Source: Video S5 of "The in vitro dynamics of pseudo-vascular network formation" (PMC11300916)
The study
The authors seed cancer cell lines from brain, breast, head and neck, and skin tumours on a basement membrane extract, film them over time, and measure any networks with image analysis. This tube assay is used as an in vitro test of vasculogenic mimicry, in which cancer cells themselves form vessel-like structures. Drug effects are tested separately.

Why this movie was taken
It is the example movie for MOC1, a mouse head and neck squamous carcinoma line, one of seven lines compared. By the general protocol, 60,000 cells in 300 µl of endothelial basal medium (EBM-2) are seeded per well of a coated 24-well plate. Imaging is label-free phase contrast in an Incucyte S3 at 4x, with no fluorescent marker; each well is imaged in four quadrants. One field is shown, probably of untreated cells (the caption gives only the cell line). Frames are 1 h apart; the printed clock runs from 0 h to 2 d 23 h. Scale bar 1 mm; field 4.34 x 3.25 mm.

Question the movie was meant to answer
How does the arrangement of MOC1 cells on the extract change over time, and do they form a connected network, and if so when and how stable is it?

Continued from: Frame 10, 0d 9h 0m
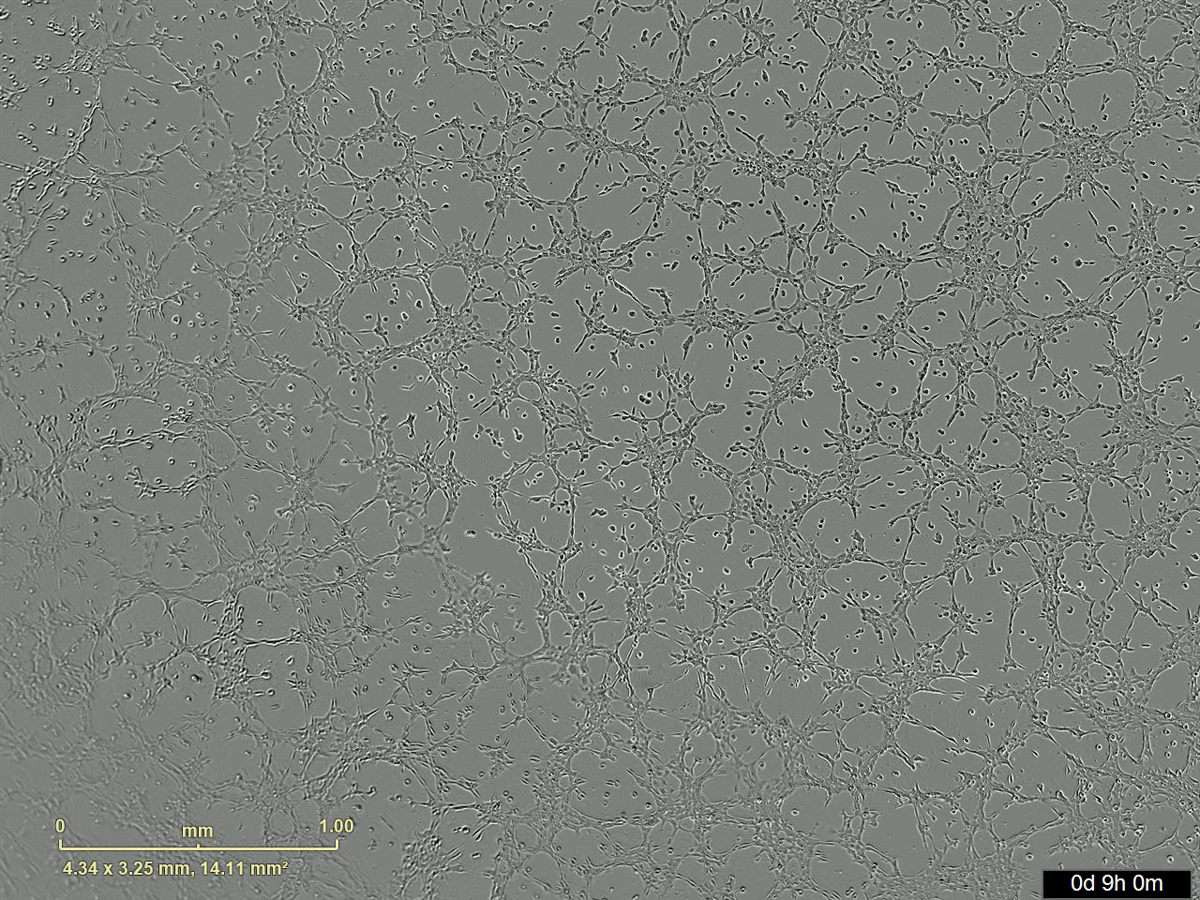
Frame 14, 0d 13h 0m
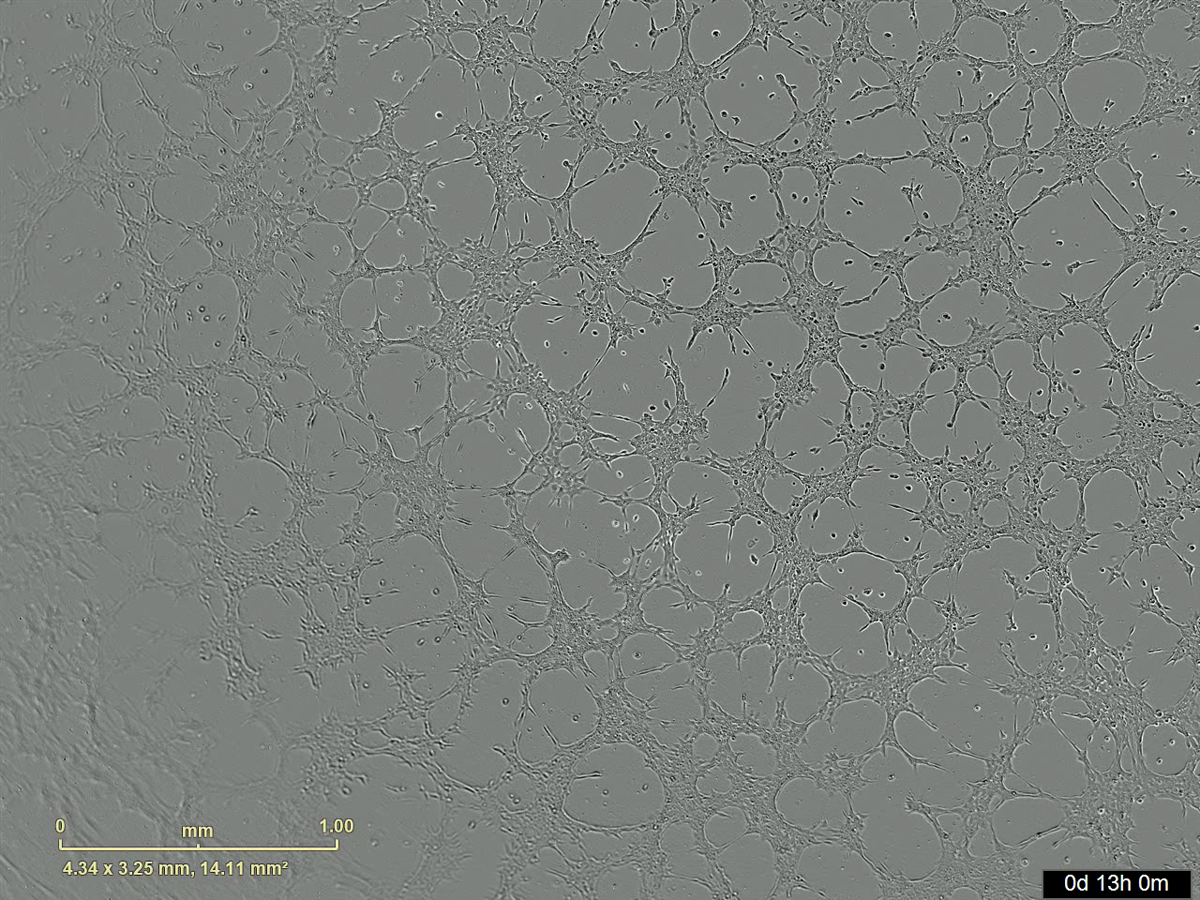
The MOC1 cells are consolidating their mesh: the network persists, but it is coarsening into fewer, thicker connections. Enclosed gaps are most numerous at about 11 h, as loose cells thin out and clumps merge into broad junctions. By 13 h some junctions are sheet-like patches a few hundred micrometres across, with smooth, rounded gaps between them, many 300–400 µm wide. In four hours, recruitment and rearrangement probably explain this better than division, although some loose cells may have detached or died.

The first link also fails: a thin beaded strand that came to join the central junction to the clump below it at 11–12 h has parted by 13 h, leaving two facing arms. New connections and breakage therefore overlap. The concave edges fit continued actomyosin tension along the cords, while the broad patches suggest that cell-cell adhesion favours packing over keeping single-file strands.

Several short spindles lie parallel in open gaps, pointing between facing junctions without visibly touching them. This strengthens the case for alignment along strained gel, though unresolved processes could also guide them. Some branches still end freely, and blurring toward the well edge means apparent loss there cannot be read as breakdown.

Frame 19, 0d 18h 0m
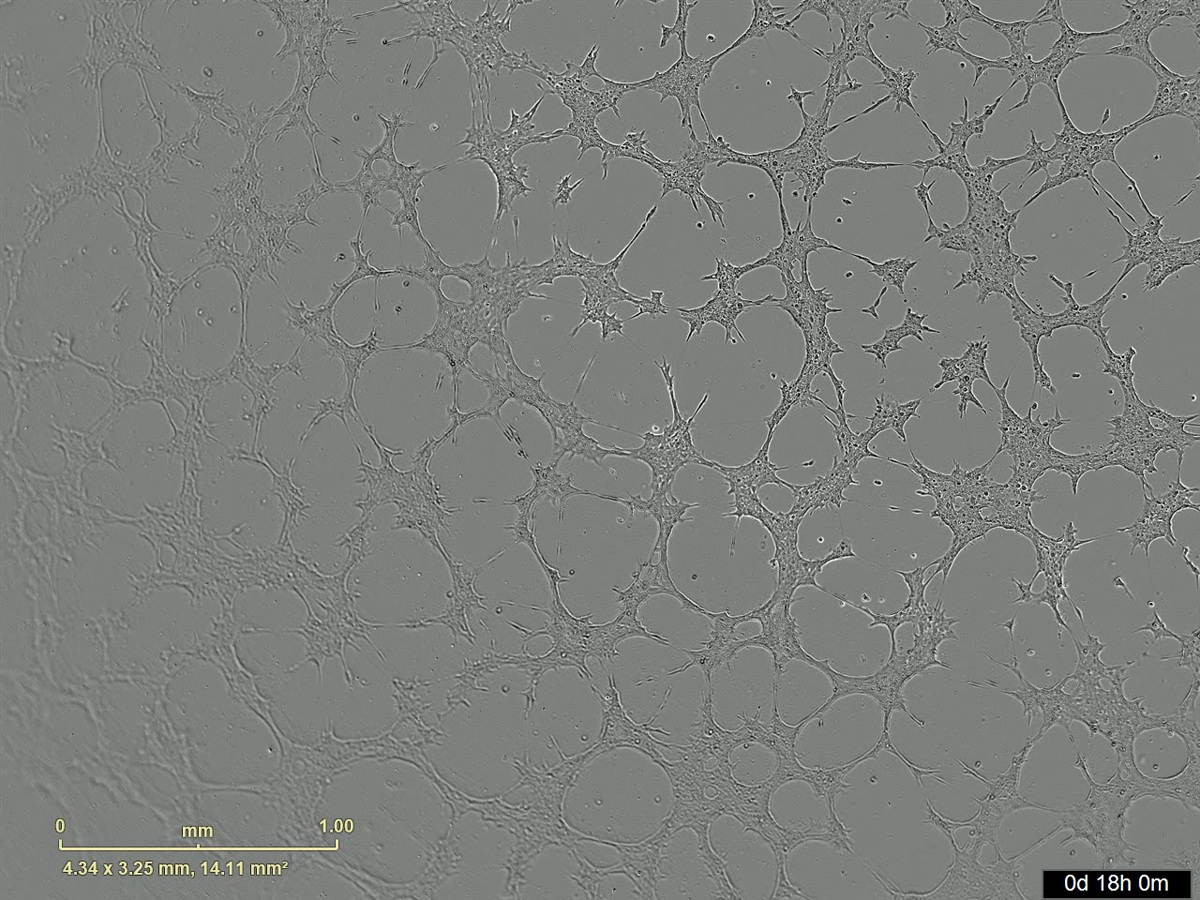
The MOC1 network is now coarsening by breaking as well as by merging, so it has passed its most finely meshed state. Breakage spreads through the interval rather than starting at its end. By 16 h several links among the small clumps between the two thick columns farthest from the well edge have already parted. By 17–18 h a cord near the centre thins and separates, leaving two spiky clumps facing each other, and a few small star-shaped groups now stand alone. Enclosed gaps fall by nearly half over these five hours as neighbours merge, some openings approaching 1 mm, while many intact loops are 400–500 µm across. Cells meanwhile compact into smoother cords and denser junctions, and loose cells dwindle.

Actomyosin tension probably outlasts adhesion where a cord is only a cell or two thick, and the freed cells recoil into their clump. Cell death or local loss of gel anchorage could also cut cords. Faint straight streaks spanning some gaps fit strained gel or thin processes remaining between groups.

Thick cords still connect much of the field, so this is selective pruning, not collapse.

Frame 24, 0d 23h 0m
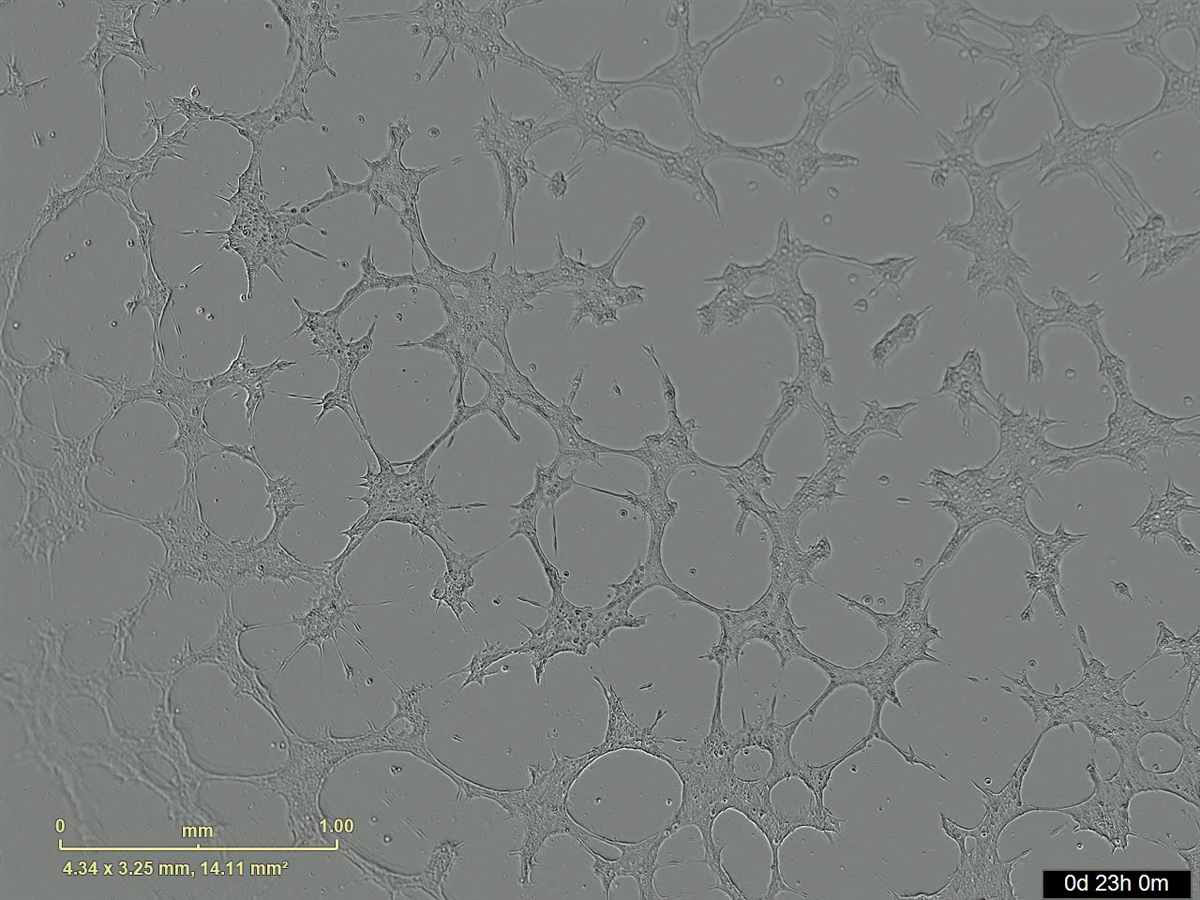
The MOC1 network keeps coarsening as weak links fail one at a time. The loss is steady, not late: enclosed gaps roughly halve between 18 and 21 h. The long bridge from the upper cord toward the neighbouring cluster narrows to a thread by 19 h and has parted by 20 h. Its two ends draw back, and by 21 h fine straight streaks span the break along the line the cord had followed, so at least these streaks probably mark what the bridge left behind, thin processes or gel it had drawn taut. By 23 h a pair of thin strands that tied the central column to the cord above has also parted, leaving a tapered stump, and a small ring has opened into the larger loop beside it.

Detached groups also contract, one star becoming a compact rod. This fits continuing actomyosin pull and cell-cell cohesion: without an opposing anchor, cells reel in their arms and round up. Weaker grip on a softened gel could act the same way.

A focus shift now reveals the well-edge side, where cords, large loops and spiky clumps remain, so the earlier blur was not collapse. Focus softens the opposite side, so its smoother outlines and missing streaks need caution. Long multicellular paths survive, but connectivity is falling.

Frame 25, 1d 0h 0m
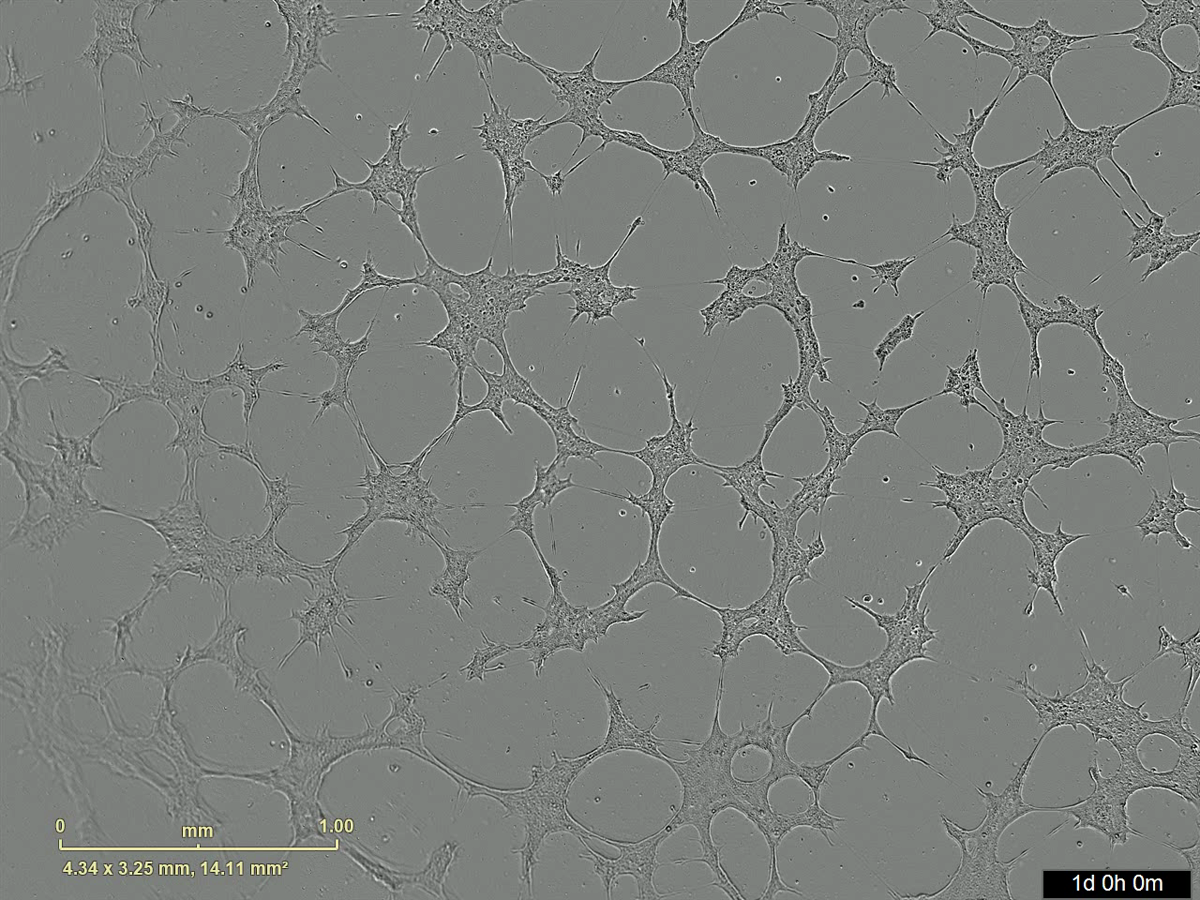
The MOC1 network mostly holds through this hour. Its main junctions and loops keep their places, so pruning is slow and intermittent. Locally, the cord under the central loop looks slimmer, and a fine link toward the neighbouring lower cluster is no longer evident, leaving a tapered arm.

Sharper focus away from the well-edge side shows fine, straight streaks spanning several gaps there, joining arms and clumps that would otherwise look separate. One runs from the upward-pointing central arm past a small teardrop-shaped cell to the clump above. Many free-looking arms are therefore probably still tethered, either by thin processes or by gel drawn taut between them. Such tethers could transmit actomyosin pull without a cellular cord.

A star-shaped group right of the central network also points a longer arm almost to the facing clump, possibly renewed bridging, though better focus may exaggerate it. Cellular connectivity remains partial.

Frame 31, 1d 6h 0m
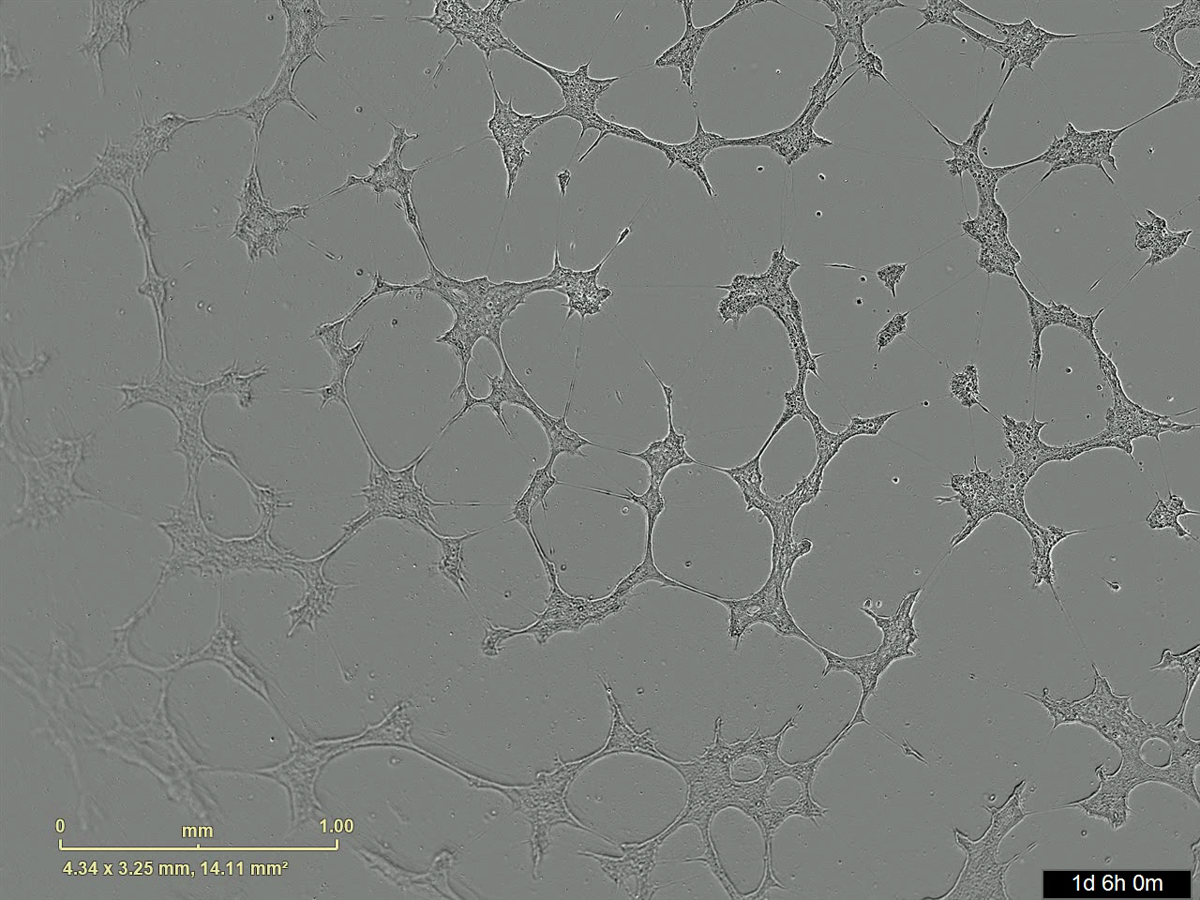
The MOC1 network is fragmenting along its weaker links while its thicker junctions compact. Over these six hours, cells part at both links of the upper central loop, along one side of the ring beside the lower right arm, and in the cord from the central column to the lower network, leaving the longer route around the right as the clearest path between them. The tapering cord between the right-hand cell mass and the cluster below it also fails by about 5 h, which isolates that mass except for fine streaks. The reaching star's arm met the facing clump at 1 h but had separated by 3 h; that clump then loses its own cord and rounds up, so the new bridge lasted only an hour or two.

Most broad loops lose closure: of about seven at least 300 µm across in the well-resolved region at 1d 0h, five have opened. Cells also fill a couple of small holes inside junctions, but most small gaps vanish because a bordering strand parts. Continuing actomyosin contraction probably thins long cords until they fail and packs cells within junctions; weakening gel adhesion could contribute.

Fine streaks still reach separated groups, some of which barely move. Residual anchorage or taut gel may hold them in place, but cell-to-cell connectivity is clearly falling.

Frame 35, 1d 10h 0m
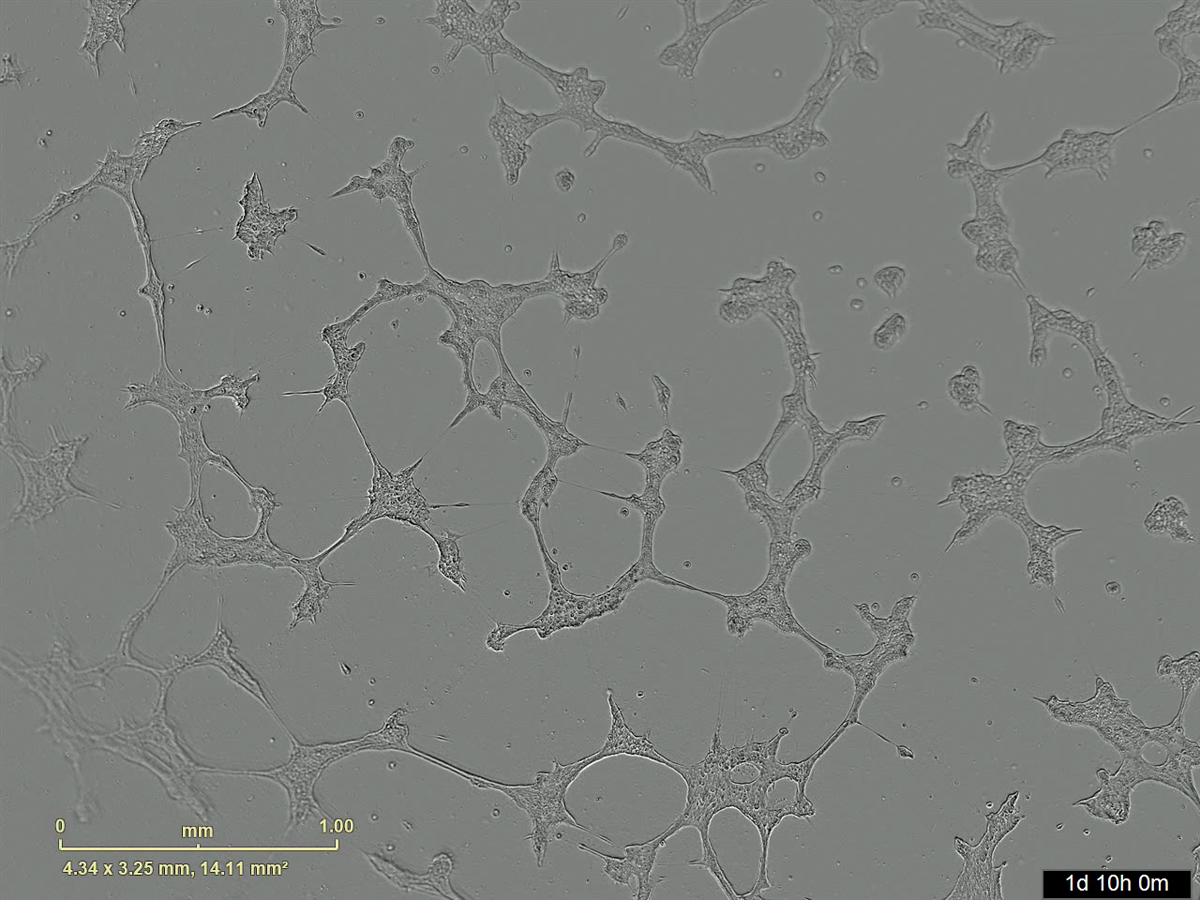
The MOC1 network keeps losing slender links, while its thicker cords and several rings hold their places. The central junction loses the short cord to the ring on its right by about 9 h, opening the broad loop below, then rounds on that side. Its upward arm thins by 8 h, and a teardrop-shaped cell is left on a fine stalk. Few broad loops away from the well edge are now closed. Toward the well edge, which is now sharper, two upper cords have parted and a spiky clump that hung from them stands alone. The cord from the small upper ring to the star-shaped junction below has also separated, although a roundabout multicellular path still joins them.

Continued actomyosin pull probably exceeds adhesion where only a cell or two carries the load, while wider cords share it. Local death or weaker gel anchorage could also contribute. Separated pieces have barely moved, suggesting that many remain anchored to the gel. Smoother clumps and missing streaks on the opposite side cannot be read as retraction, because focus has softened there.

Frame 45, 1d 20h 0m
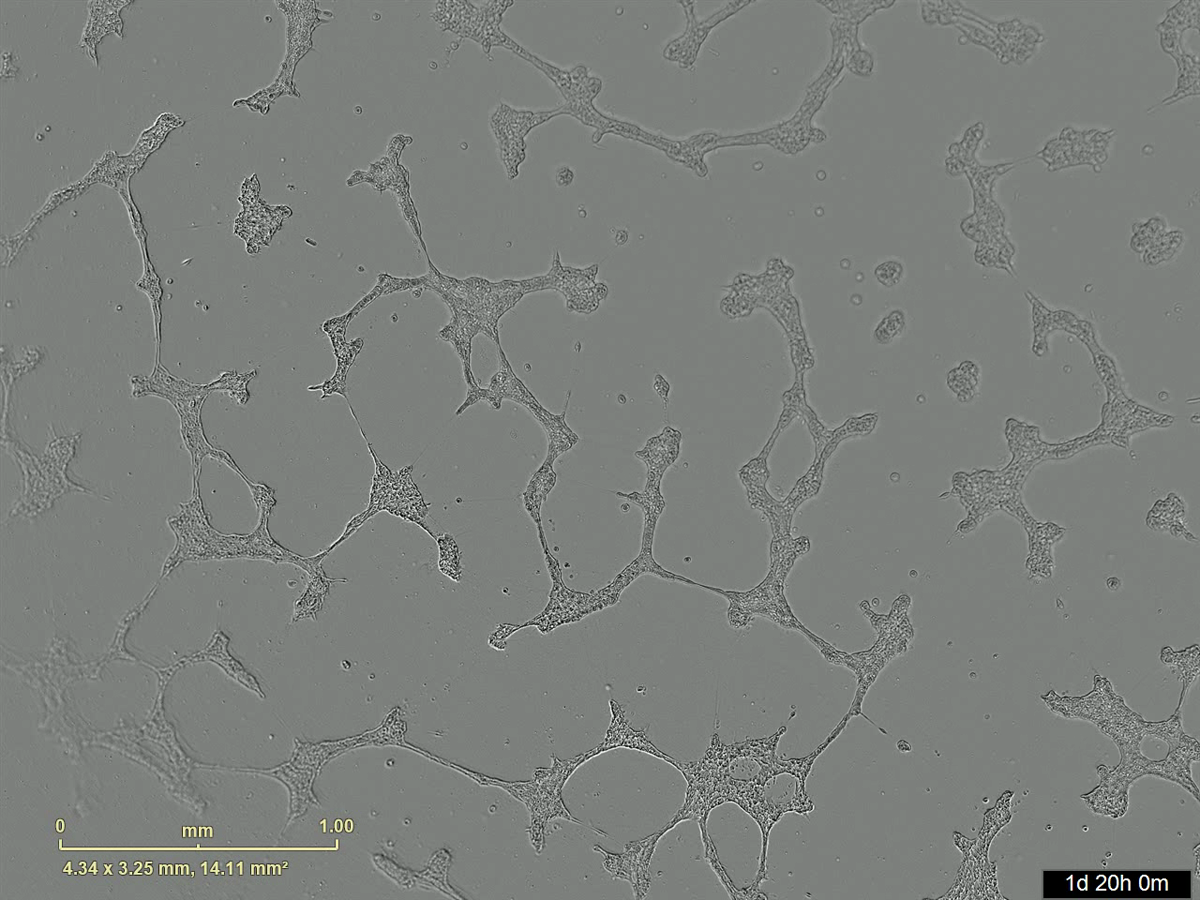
The MOC1 network has entered a slow, near-stationary phase. Over ten hours, cells keep nearly all the main junctions, the small central rings and the long path to the lower network in place, losing only a few slender links. Toward the well edge, a cord tip parts from the junction below by 12 h and shortens into a wedge. At the far right, the cord tying a clump to its neighbour thins to a beaded thread by 17 h.

The commoner change is at free ends: cells draw in spikes and side arms, as where the central junction's right arm loses its protrusion and the central upright's side arm shrinks to a stub. Single cells change too: a spindle lying along a tether beside the left-central junction shortens by 14 h and is a small round body by 20 h. In that junction and the clump below it, cells that looked smooth and elongated at 10 h now look beaded and rounded by 20 h, in comparable focus. This fits cells probably still anchored at junctions but with waning spreading and protrusion; ageing medium or declining viability could contribute.

The softer right side at 20 h exaggerates rounding, and missing streaks there cannot be scored as lost: one central tether was still visible at 18 h.

